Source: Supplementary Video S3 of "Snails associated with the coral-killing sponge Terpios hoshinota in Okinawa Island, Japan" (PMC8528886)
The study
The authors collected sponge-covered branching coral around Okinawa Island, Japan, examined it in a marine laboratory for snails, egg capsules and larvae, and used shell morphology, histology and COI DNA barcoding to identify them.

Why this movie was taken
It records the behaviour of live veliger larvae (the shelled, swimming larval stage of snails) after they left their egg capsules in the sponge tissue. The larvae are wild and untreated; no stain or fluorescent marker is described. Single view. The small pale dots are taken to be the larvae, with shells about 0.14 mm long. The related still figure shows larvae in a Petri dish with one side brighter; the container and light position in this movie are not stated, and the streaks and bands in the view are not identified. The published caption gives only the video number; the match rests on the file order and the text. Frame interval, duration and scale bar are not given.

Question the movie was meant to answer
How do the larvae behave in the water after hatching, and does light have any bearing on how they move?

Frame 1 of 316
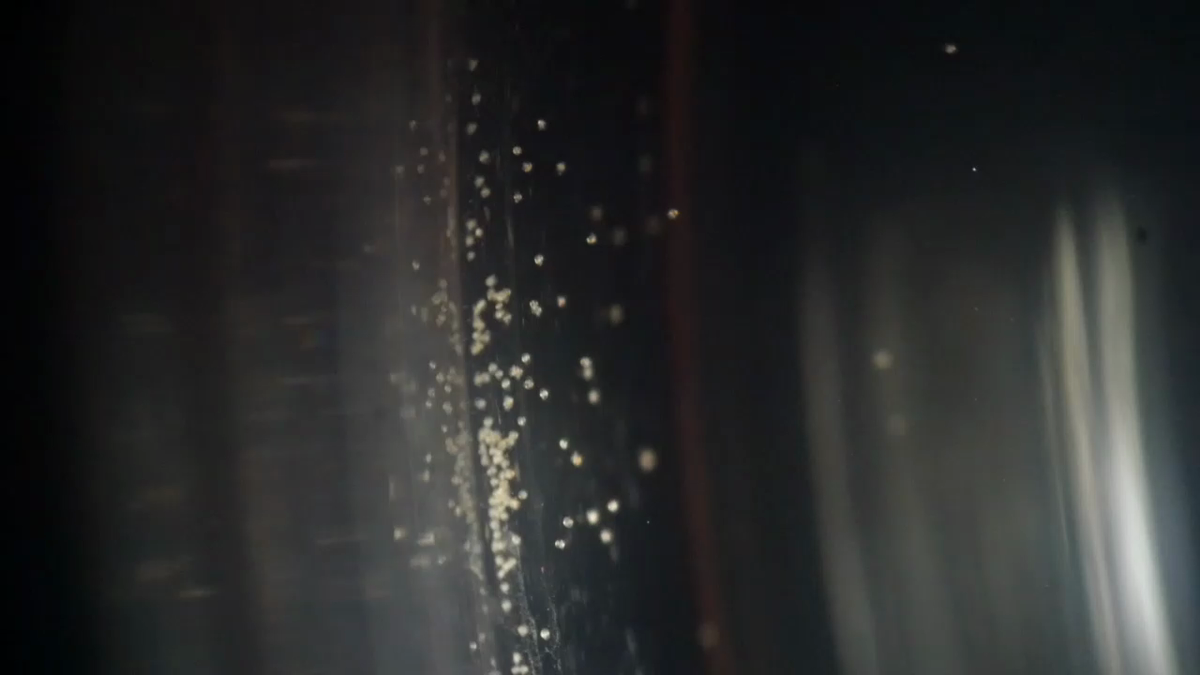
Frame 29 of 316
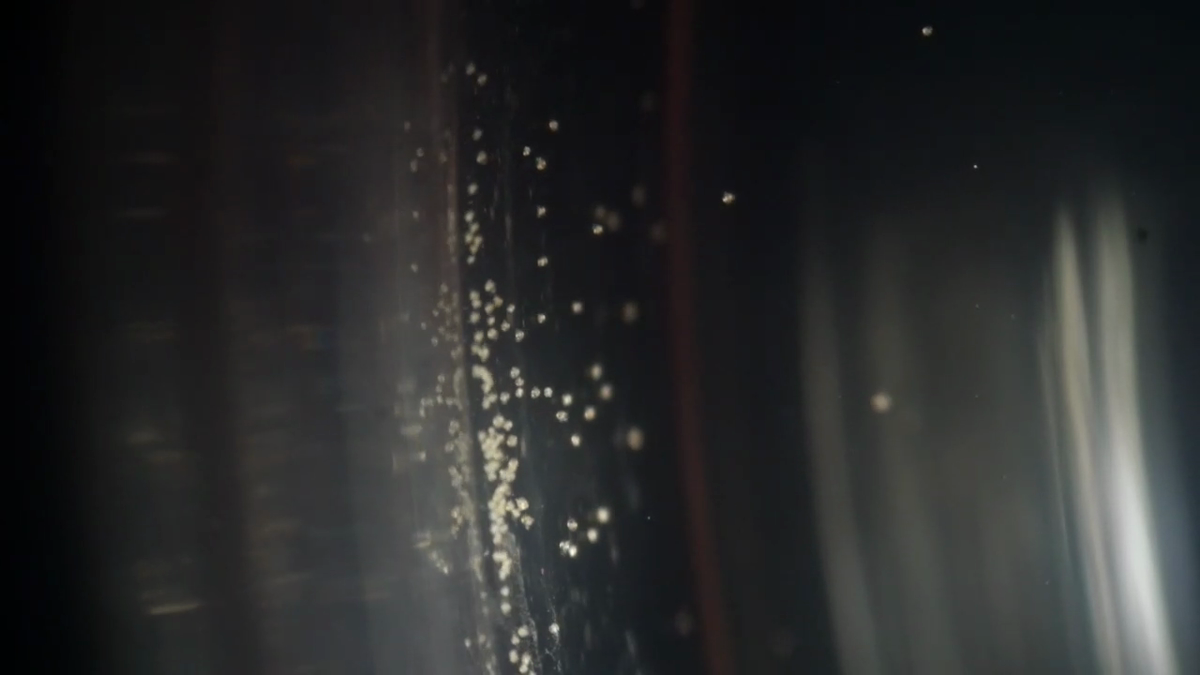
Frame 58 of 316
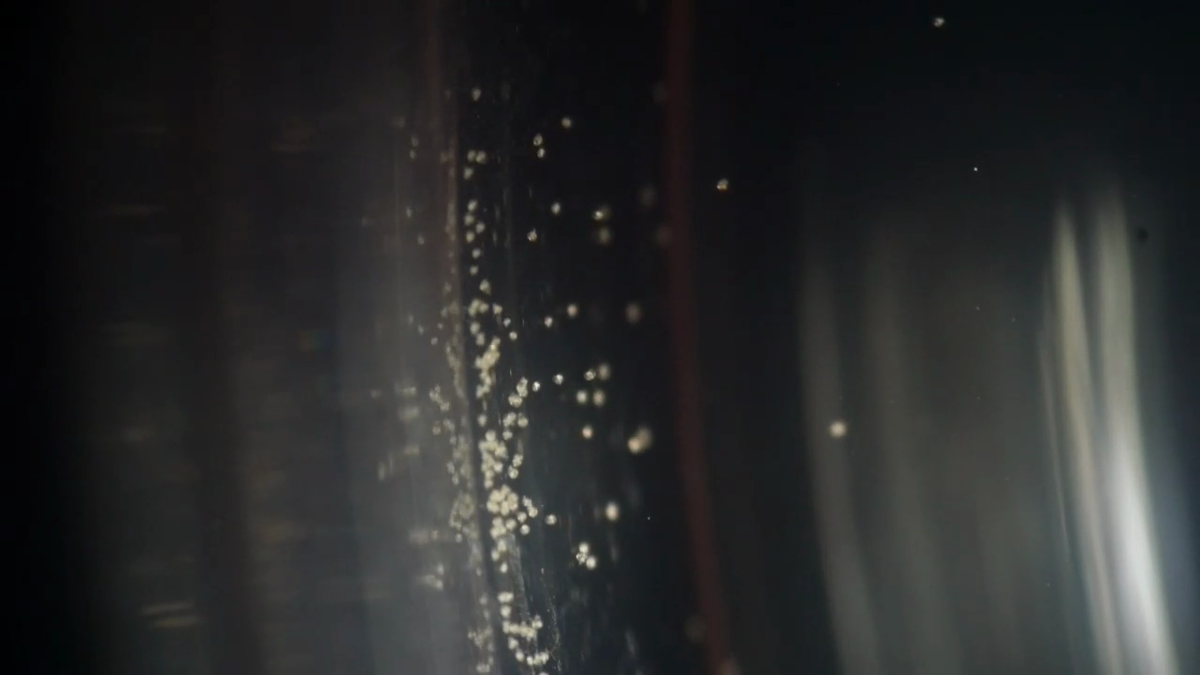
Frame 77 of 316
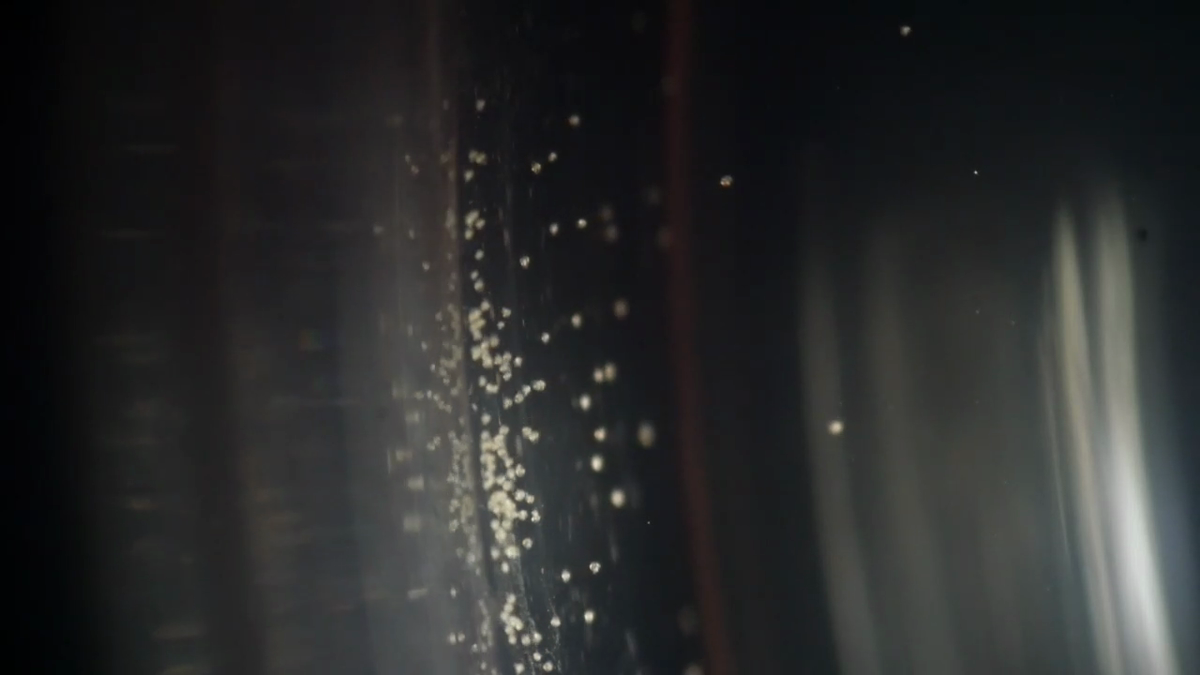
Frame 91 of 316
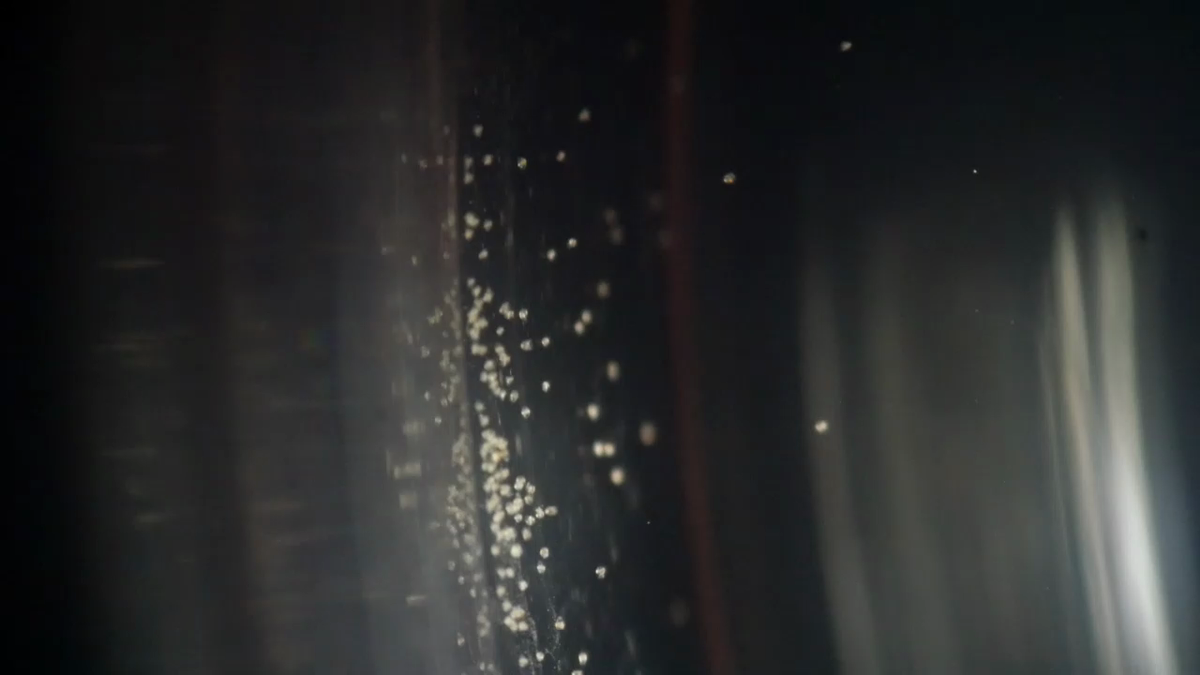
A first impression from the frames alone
One larva crosses most of the open water toward the crowd in a staircase of fast runs and near-stops. Followed across the whole movie, this larva's inward progress is sustained. It makes short inward runs (about frames 73-91, 129-154 and 190-208). Between them are plateaus with little motion or a slight backstep (about 19-58, 91-118 and 154-185). Its net approach is several tens of shell widths by eye. The notes read each plateau as the end of attraction, but the full path looks like one repeated cycle with a steady inward bias. A wide helix or trochoid seen from the side would give alternating fast and slow phases, and in other ciliated larvae helical swimming is how a directional cue is tracked. Rhythmic velar spreading and partial retraction is an alternative. The inward direction also leads away from the bright streaks.

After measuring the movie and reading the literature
A baby snail swims lightward in stop-start bursts
One newly hatched snail larva crosses the open water to the crowd at the bright side of the dish in three well-tracked cycles, each time speeding up slowly, stopping abruptly and drifting slightly back; why it stops could not be seen.

What cannot be tested comes first: the cilia are too small to see, the light was never switched, and there is one camera. The cause of the staircase is therefore inference. The staircase itself is real. I followed the isolated larva in every frame. By frame 208 it had moved 307 px toward the crowd, with 358 px of leftward travel against 51 px of rightward creep. The reader's plateaus are there, each with a slow backstep of about 8-11 px. The larva runs on past frame 208 and stops near 232; after about 245 its identity is unsafe.

In 3 of 3 secure cycles, leftward speed ramps up over 26-37 frames and collapses within 4-12. A steady helix seen from the side should be more symmetrical and should swing to and fro across its axis; this larva instead moves sideways in one-way steps late in its runs and is nearly still in both picture axes during plateaus. If it were really swimming at constant speed, it would have to travel a hidden 270-400 px along the line of sight in each cycle. Its spot width stays between 6.3 and 8.1 px, while a second larva that comes into focus shrinks from 15.6 to about 9 px. A helix is thus unlikely, not excluded.

The best reading is swimming cut off by velar ciliary arrest or partial retraction, the reader's second alternative. Two results limit it. The rhythm is not proven: two secure intervals, 65 and 75 frames, do not beat random stopping (P 0.07, or 0.19 with a refractory gap), although the velocity autocorrelation does beat a random-velocity null (P 0.007-0.028). And the pattern is not shown for the crowd: sudden stops outnumber sudden starts only 24 to 17, which is not significant. One other isolated larva steps leftward irregularly, with 3 of 4 stops following a slower rise. The backward drift is unexplained.

The direction needs no new idea. The authors report strong positive phototaxis, and their figure and supplement name the left as the bright side. The streaks on the right therefore do not show movement away from light. The paper gives no speeds, pauses or cycles. Velar ciliary arrests are established in gastropod veligers, and rhythmic stop-and-go swimming in an annelid larva. What remains new is the shape of one Joculator larva's path. Filming hatchlings at higher magnification, in darkness and with a movable light, would settle it.

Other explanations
1. Wide helix or trochoid seen from the side (reader's favourite), about 15%. For: one harmonic of period 66 frames plus a trend explains 78% of x-velocity variance. Against: rise is about 3-7 times the fall; y advances in one-way steps late in runs and is flat in plateaus; focus is constant. The test that would decide, a second view, cannot be run.
2. Nearly constant 3D speed with gradual turns and sudden turn-aways, about 10%. Against: same depth argument.
3. Irregular pausing with no cycle, compatible with the stop-and-go reading: the interval test does not exclude it.
4. Water motion or stage disturbance, about 4%. Against: speck still in x during plateaus; stops in other larvae are spread over many frames. If the speck is attached to glass this control is void, though its wandering in y suggests it is free.
5. Tracking swap, about 3% before frame 245.
6. Attraction to the crowd or repulsion by the right-hand streaks: cannot be separated from light in this movie.

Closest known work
Nearest: PMC7017327 (opened, passages), a review listing spontaneous and induced velar ciliary arrests in gastropod veligers (Calliostoma, Phestilla, Haliotis, Crepidula) and alternating closure and beating that controls depth in planktonic larvae. Same: stop-and-go ciliary swimming in veligers. Left as new: a Joculator veliger, and the slow-ramp, abrupt-stop form of its travel toward the bright side, in one animal.
PMC5531833 (opened, passages): Platynereis stop-and-go pacemaker with alternating swimming and sinking. Differs: annelid, mechanism measured, not travel to light.
PMC3867405 (opened, passages): Crepidula veliger speed, velum and ciliary beat; cites ciliary arrest and phototaxis studies. Differs: short high-speed records, no staircase in the passages read.
PMC2781859 (search abstract only): evolution of phototaxis, three-dimensional steering.
PMC8528886 (source, opened): phototaxis only.

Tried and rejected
Camera drift: none. Bulk flow: speck still in x. Identity swap: none seen to about 245, ambiguous later. Simple helix: asymmetry and constant focus count against it. Fixed period: two secure intervals do not beat a random-stop null. Population-wide sawtooth: excess of stops over starts not significant. The first population figure (rise longer than fall in 19 of 24 stops) is set aside because the detector requires a quick fall. Mass inflow: detections at x>560 go from 31 to 27 and the median x is flat, so the crowd was already gathered. A script failed on syntax and was rerun. Physical speeds not given because frame interval and scale are unpublished.

